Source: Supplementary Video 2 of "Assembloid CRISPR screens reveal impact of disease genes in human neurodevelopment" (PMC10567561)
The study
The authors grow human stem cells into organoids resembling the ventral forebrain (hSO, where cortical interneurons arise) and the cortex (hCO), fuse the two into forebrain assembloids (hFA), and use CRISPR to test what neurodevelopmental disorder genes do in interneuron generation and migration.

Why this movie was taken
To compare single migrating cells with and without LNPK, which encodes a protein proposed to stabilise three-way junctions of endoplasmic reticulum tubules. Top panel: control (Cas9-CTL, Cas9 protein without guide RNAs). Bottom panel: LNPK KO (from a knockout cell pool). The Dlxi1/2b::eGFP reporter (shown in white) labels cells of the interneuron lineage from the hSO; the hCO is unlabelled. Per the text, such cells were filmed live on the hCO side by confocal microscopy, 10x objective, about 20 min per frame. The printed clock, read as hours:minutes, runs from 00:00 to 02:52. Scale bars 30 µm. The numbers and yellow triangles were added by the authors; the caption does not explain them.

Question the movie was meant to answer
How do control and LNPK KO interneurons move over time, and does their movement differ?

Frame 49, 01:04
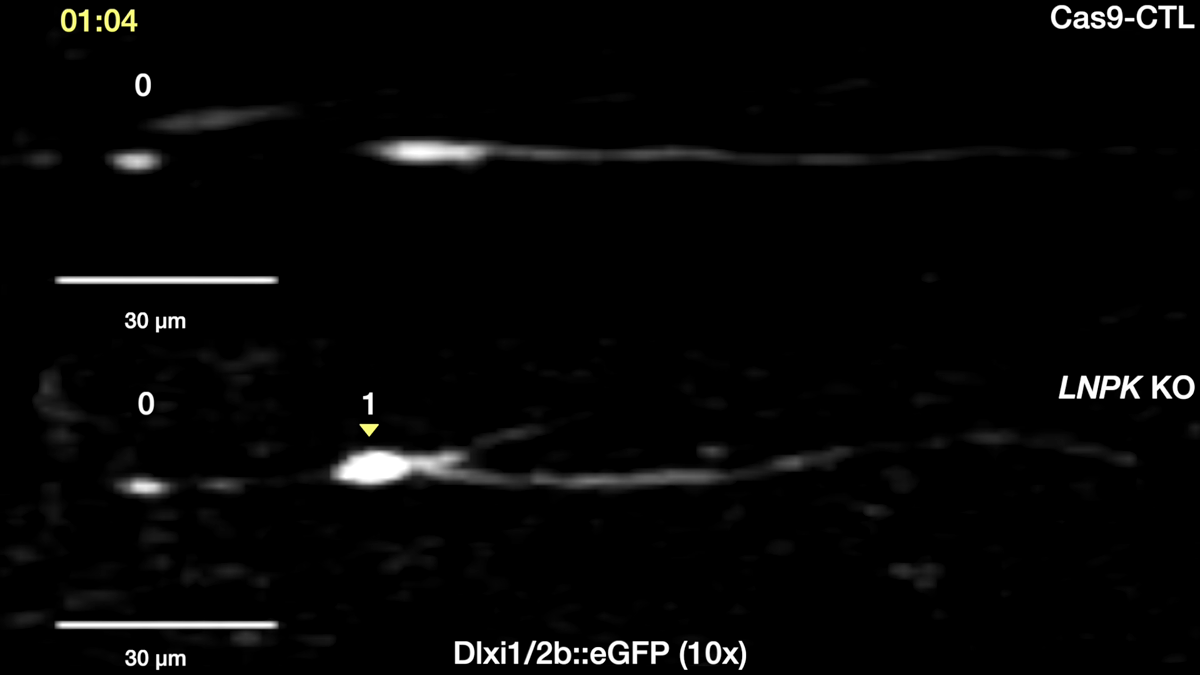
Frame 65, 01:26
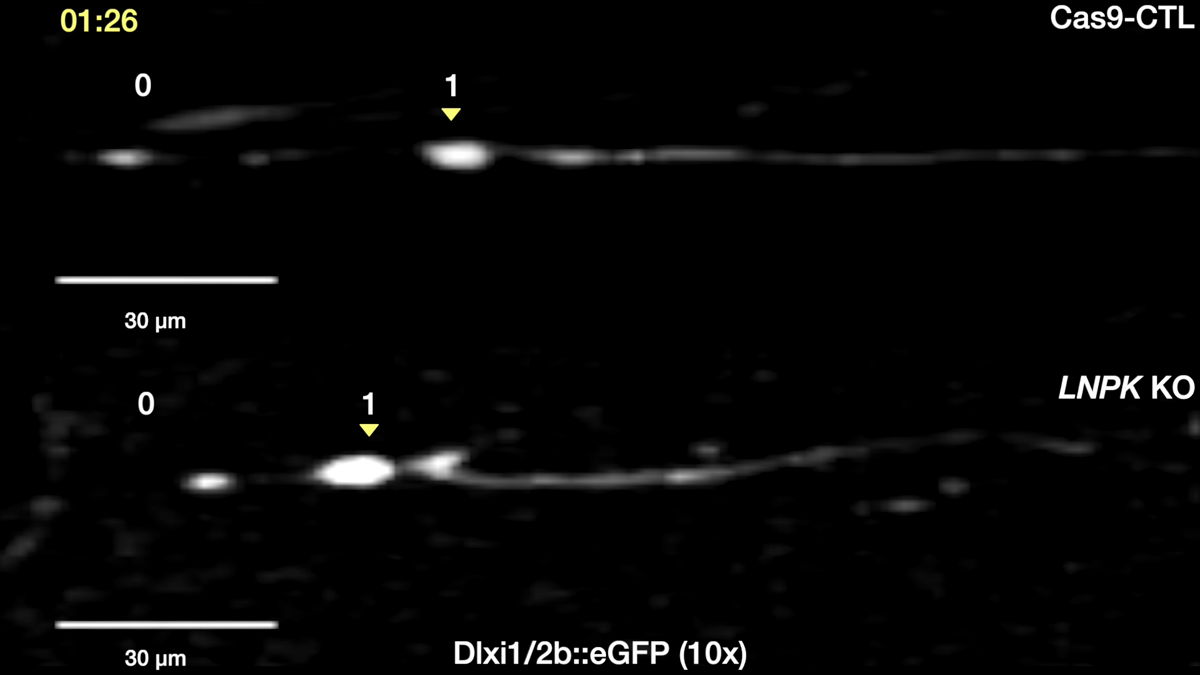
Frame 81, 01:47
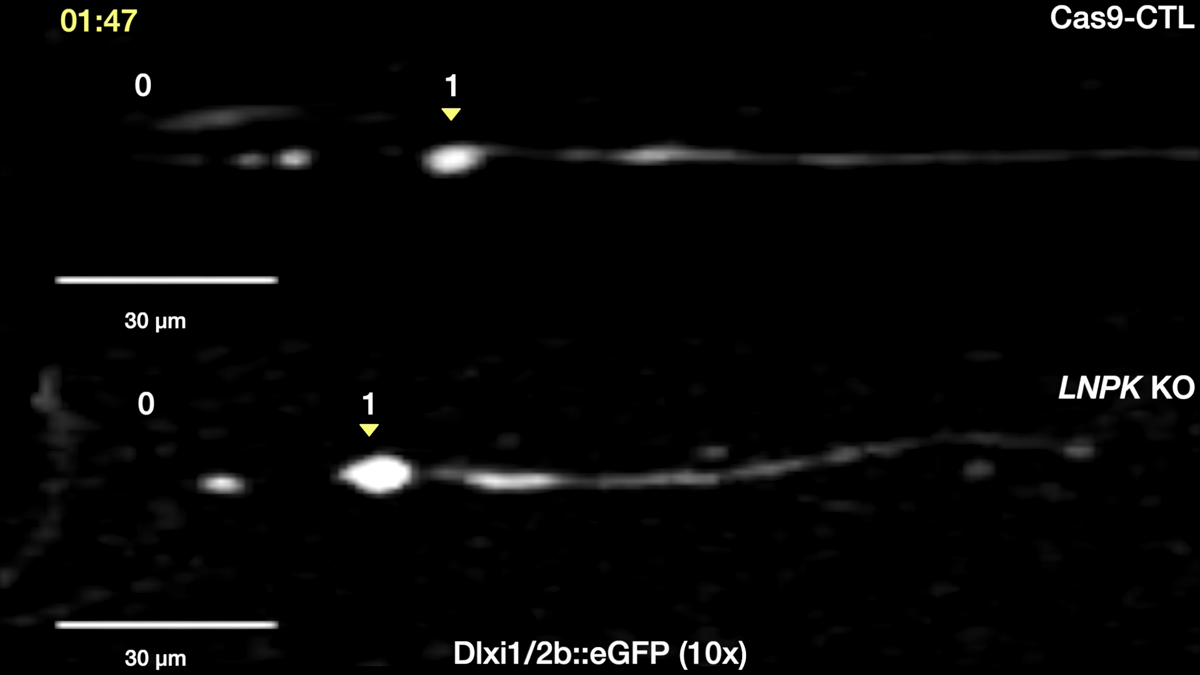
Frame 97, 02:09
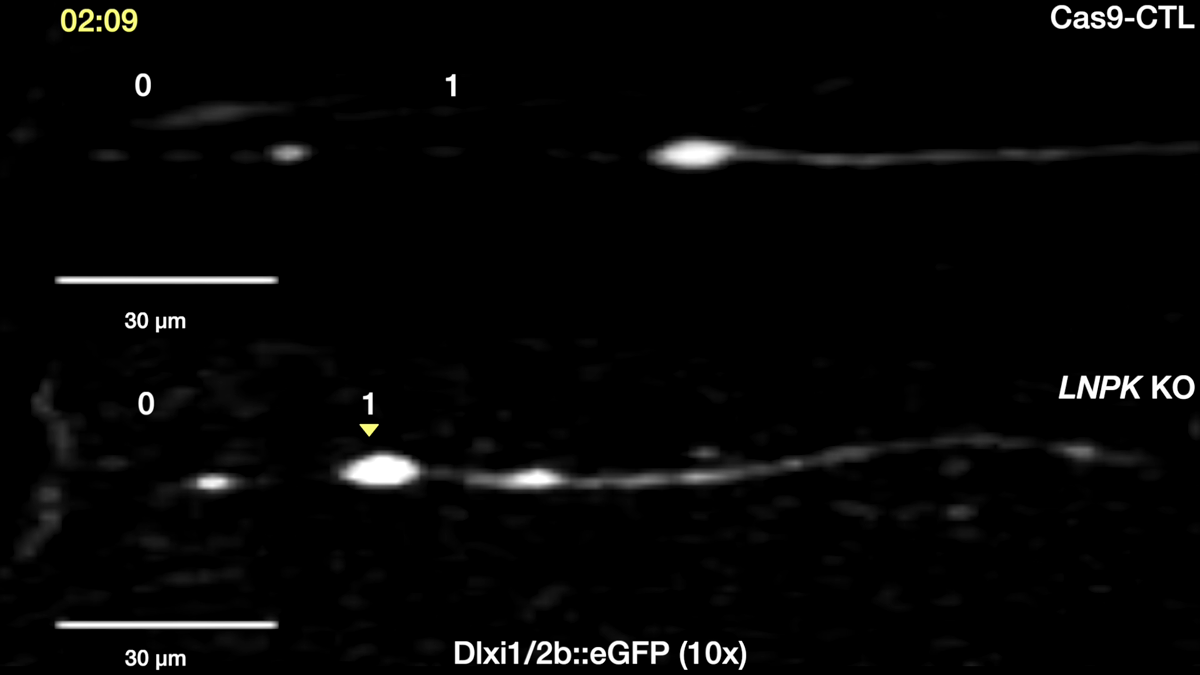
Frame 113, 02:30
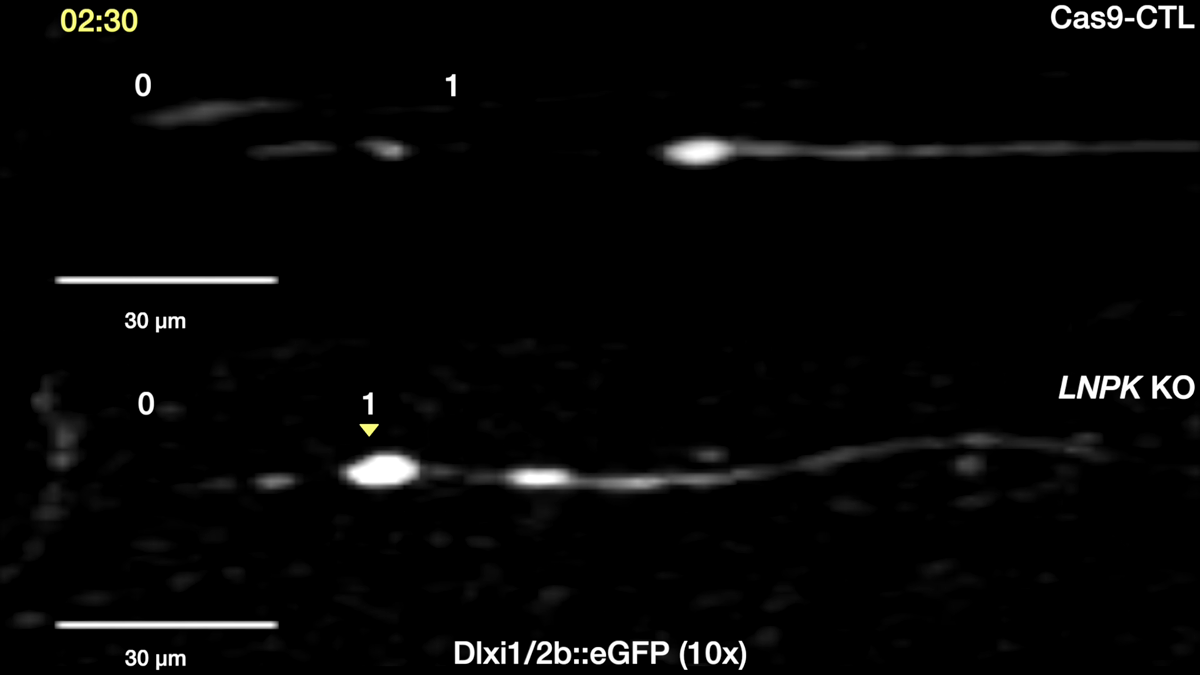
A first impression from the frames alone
Bright spots behind the cells recur at the same few places, so they may be fixed stations that fill and empty, not beads sliding forward. Frames: in the control, spots recur at about 15 µm (01:26, 01:47), 20 µm (01:47, 02:09, 02:52) and 33 µm (02:30, 02:52) ahead of the '0' mark. In the LNPK KO cell, a spot about 9-10 µm ahead of '0' is dim at 01:04, bright from 01:26 to 02:09, dim at 02:30 beside a brighter spot about 18 µm ahead, and present again at 02:52 when the 18 µm spot is gone. Smooth forward sliding would not give this return. The control's 33 µm station also lies near a faint swelling of its leading process at 00:00, before the soma passed. Inference: these may be adhesion sites, narrow tissue gaps or varicosities fixed to the substrate through which cytoplasm hops. This revises the notes' reading of a steadily retracting spot.

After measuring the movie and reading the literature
Migrating neurons' tails advance in hops and pauses
In two filmed human interneurons the bright material in the tail moved forward in uneven steps, sometimes leaving a faint spot behind, but nothing shows that these spots are permanent stations that empty and refill.

When a cortical interneuron moves, its soma jumps forward and a thin trailing process must follow. The first reader proposed that bright spots in this process mark fixed stations that fill and empty. The tests that would settle this, faster imaging and a membrane or adhesion label, cannot be run here. What is available, nine images of two cells at 21.5 min spacing, supports only part of it.

The spots are real and some places recur: about 15, 20.5 and 34.7 µm ahead of mark '0' in the control, about 10 µm in the LNPK KO cell. An off-track spot allows registration of the KO panel, and the 10 µm place then stays within about 1.5 µm. In the control the only reference is a neighbouring cell; corrected by it, spot clustering is no longer significant at any tolerance (p 0.12-0.91).

Refilling is the weak point. It is seen at 0 of 3 control places: the 20 µm site fades through 67k, 59k, a 31k smear and 18.6k units. The one KO dip and recovery bottoms out inside the background range, where a focus change would suffice. The reader also missed a KO spot at 31 µm in the last image, a likely destination of the spot that 'disappeared'. A control station existing before the soma passed is not supported (r = -0.14).

The brightest trailing spot shows net advance in 2 of 2 cells, unevenly: after KO drift correction, 5 of 10 intervals are steps of 8-23 µm and 5 of 10 are near-stationary. I therefore favour stepwise tail retraction. Against a tidy version of this, a residue was left after only 2 of 5 steps, steps did not keep a fixed lag behind soma jumps, and KO rear signal fell and partly recovered. A fast slide within one interval would look the same, and identity of spots between images is assumed. The cause of pausing is untested.

The paper prints these cells in Fig. 3d without comment on the tail in the passages read. Extended Data Fig. 8b, at 10 min intervals with an ER label, marks material left behind one nucleus: most travels forward while a dim spot stays. Videos 3 and 4 gave no fair test. Tail retraction and substrate-held swellings behind migrating cells are known. What remains new is small: one KO site that holds its place, with one doubtful refill.

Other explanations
1. Fixed stations that fill and empty (about 15%). For: raw control coincidences within 0.3-0.6 µm; KO place holds after registration; KO peak 36 then 77. Against: 1 possible refill in 2 cells, at the noise limit; control clustering lost after drift correction; no control match to pre-passage swellings.

2. Smooth sliding of persistent beads (about 8%). For: bright spots net advance in 2 of 2 cells; no residue after 3 of 5 advances; sampling is coarse. Against: 5 of 10 intervals show almost no movement, and constant speed misses by up to 57 px.

3. Detached fragments or migrasome-like remnants (about 7%). For: isolated dim spots stay and fade. Against: bulk signal moves forward; continuity untested.

4. Debris, neighbouring cells or focus change for the whole pattern (about 5%). For: 10x in thick tissue; fixed off-track spots exist; KO total rear signal fluctuates. Against: main spots are far above background peaks and appear only behind the soma.

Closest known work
Nearest opened: PMC10567561 (source, passages and figures), Extended Data Fig. 8b. Same: human cell in hCO, trailing material moving forward in steps while a dim spot remains at about the same place at 40, 50 and 60 min (by eye). Differs: ER label, no analysis of recurring positions.

PMC7642122 (opened, passages): mouse interneuron nucleokinesis; centrosomes entering the trailing process. No recurring trailing spots in the passages read.

PMC4522564 (opened, passages): tail retraction as the last migration step, thin trailing processes; no spot dynamics.

PMC7617726 (opened, passages): review of swellings on retraction fibres, integrin-rich migrasomes, tension-driven pearling; no neuronal refilling in the passages read.

PMC5674152 (listing only): integrin-ECM pairing determines migrasome formation. PMC6724882 (Bellion 2005): not in the open collection, unread.

Left as new: one KO place that holds within about 1.5 µm, and uneven GFP advances in two cells; refilling is not established.

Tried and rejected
Control return at 20 µm: the 02:30 place lies inside a smear, so it is not empty, and its signal only declines. Control 33 µm place pre-existing: peaks at 384-395 px exist at 00:00 and 00:21 but profile r = -0.14. KO 18 µm spot vanishing: a spot at 363 px was overlooked. Long-lived leading-process stations: lag-1 correlation only 0.23-0.27 near zero shift; the control peak drifts forward at longer lags and the KO peak is lost at lags 3 and 5. Whole-band KO registration was weak (r 0.28-0.46), so one off-track spot was used. My earlier wording that rear steps follow soma jumps by one frame did not survive a recount and is withdrawn. No KO-control difference is claimed.

